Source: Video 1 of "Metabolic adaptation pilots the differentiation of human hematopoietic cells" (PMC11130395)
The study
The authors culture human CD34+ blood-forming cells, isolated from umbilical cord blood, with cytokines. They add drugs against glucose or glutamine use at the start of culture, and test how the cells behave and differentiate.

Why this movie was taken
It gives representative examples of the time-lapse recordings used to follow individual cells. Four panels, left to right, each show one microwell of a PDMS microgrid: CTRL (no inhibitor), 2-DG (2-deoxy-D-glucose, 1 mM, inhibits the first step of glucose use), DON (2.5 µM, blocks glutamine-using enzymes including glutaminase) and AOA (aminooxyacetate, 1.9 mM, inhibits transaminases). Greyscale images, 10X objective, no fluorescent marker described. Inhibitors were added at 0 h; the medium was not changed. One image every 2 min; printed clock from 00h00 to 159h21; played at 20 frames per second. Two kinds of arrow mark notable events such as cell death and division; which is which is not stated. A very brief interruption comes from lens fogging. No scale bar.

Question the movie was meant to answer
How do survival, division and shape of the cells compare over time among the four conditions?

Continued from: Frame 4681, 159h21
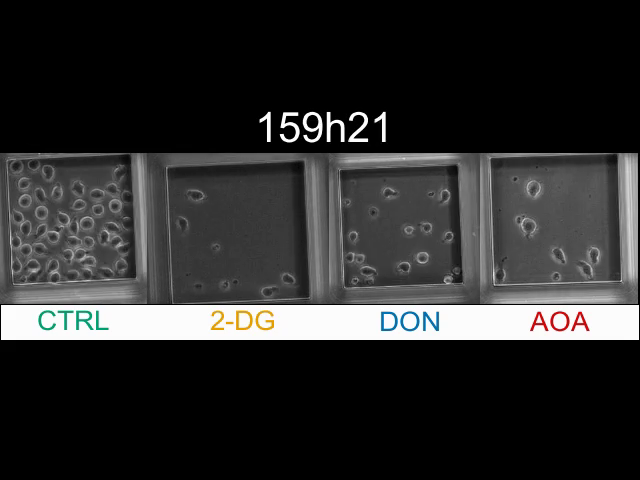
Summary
Cord-blood CD34+ cells leave quiescence under cytokines, grow, then divide, drawing on glucose for energy and sugars and on glutamine and transamination for nucleotides and aspartate. For about two days no well clearly gained cells, yet survivors crawled and reshaped throughout, even under drugs. Early deaths came in three wells: one 2-DG cell collapsed at about 3 h, two AOA cells within about 8 h, and one of two untreated cells fragmented at about 28 h. Short arrows fit deaths and long arrows divisions.

First divisions followed: CTRL at about 50 h and 2-DG by 52h34m (both seen through fog), DON at 70h16m and AOA at 94 h. The CTRL well reached about 12 cells at 112 h and about 45 at 159h21. DON rose from three active cells to eleven by 121 h and fourteen by 139 h, then stalled as cells died from 146h32. AOA went from one cell to two, to four by 128h34 and six at the end. 2-DG went from three to four, to five at 74h54m, lost one cell at 78h10m, and then held four to the end.

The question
Partly answered. Division differed most: at 159h21 CTRL is crowded, DON holds about a dozen active cells, AOA six and 2-DG four, from one, three, one and three active cells respectively at 33h46m. 2-DG therefore shows the least net growth. After 78 h this is not death offsetting division: its four cells neither divide nor die for 81 h. DON instead shows continuing division offset by late death.

Survival cannot be ranked, since a death occurred in CTRL too and some bodies looked abnormal before the drugs could act, but late deaths (146 to 152 h) were marked only in DON. Shape is dynamic everywhere: elongated cells with trailing knobs appear in all wells, while late CTRL cells are more often round. Fogging obscures roughly 20 to 57 h, CTRL's third cell at 58h33m has no visible origin, and one well each cannot establish drug effects.

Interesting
First, AOA may delay the first division more than later cycles. Its first came at 94 h, the next two rounds after about 33 and 29 h; in other work founders divided at 35 to 80 h and later cycles took 20 to 22 h (PMC5531424). All its cycles may thus be slow, and its cells round up larger before dividing. Cells might adapt, or the founder might simply have been deeply quiescent. Confidence is low, as this is one lineage. Track many single cells with a FUCCI cell-cycle reporter, with and without added aspartate.

Second, DON cells look small at 159h21, although earlier DON cells rounded for mitosis at nearly CTRL size. The change comes with the late deaths, so reserves may run down after several divisions, or these may be recent daughters or a different lineage. In glutamine-deprived haemogenic endothelium, proliferation needed both α-ketoglutarate and nucleosides restored (PMC8413451). Confidence is low to moderate. Measure volume against cell-cycle stage and lineage markers, and try nucleoside rescue.

Third, four 2-DG cells kept migrating for 81 h without dividing or dying, after two divisions in that well. This resembles cycle arrest with motility spared; mitochondrial ATP may cover movement while biosynthesis or cytokine signalling fails. In gastrointestinal tumour cells 2-DG impairs glycosylation of the receptor KIT and arrests growth, and mannose rescues it (PMC4364009). Confidence is moderate for the behaviour, low for the cause. Test mannose rescue, ATP sensors and cell-cycle reporters.

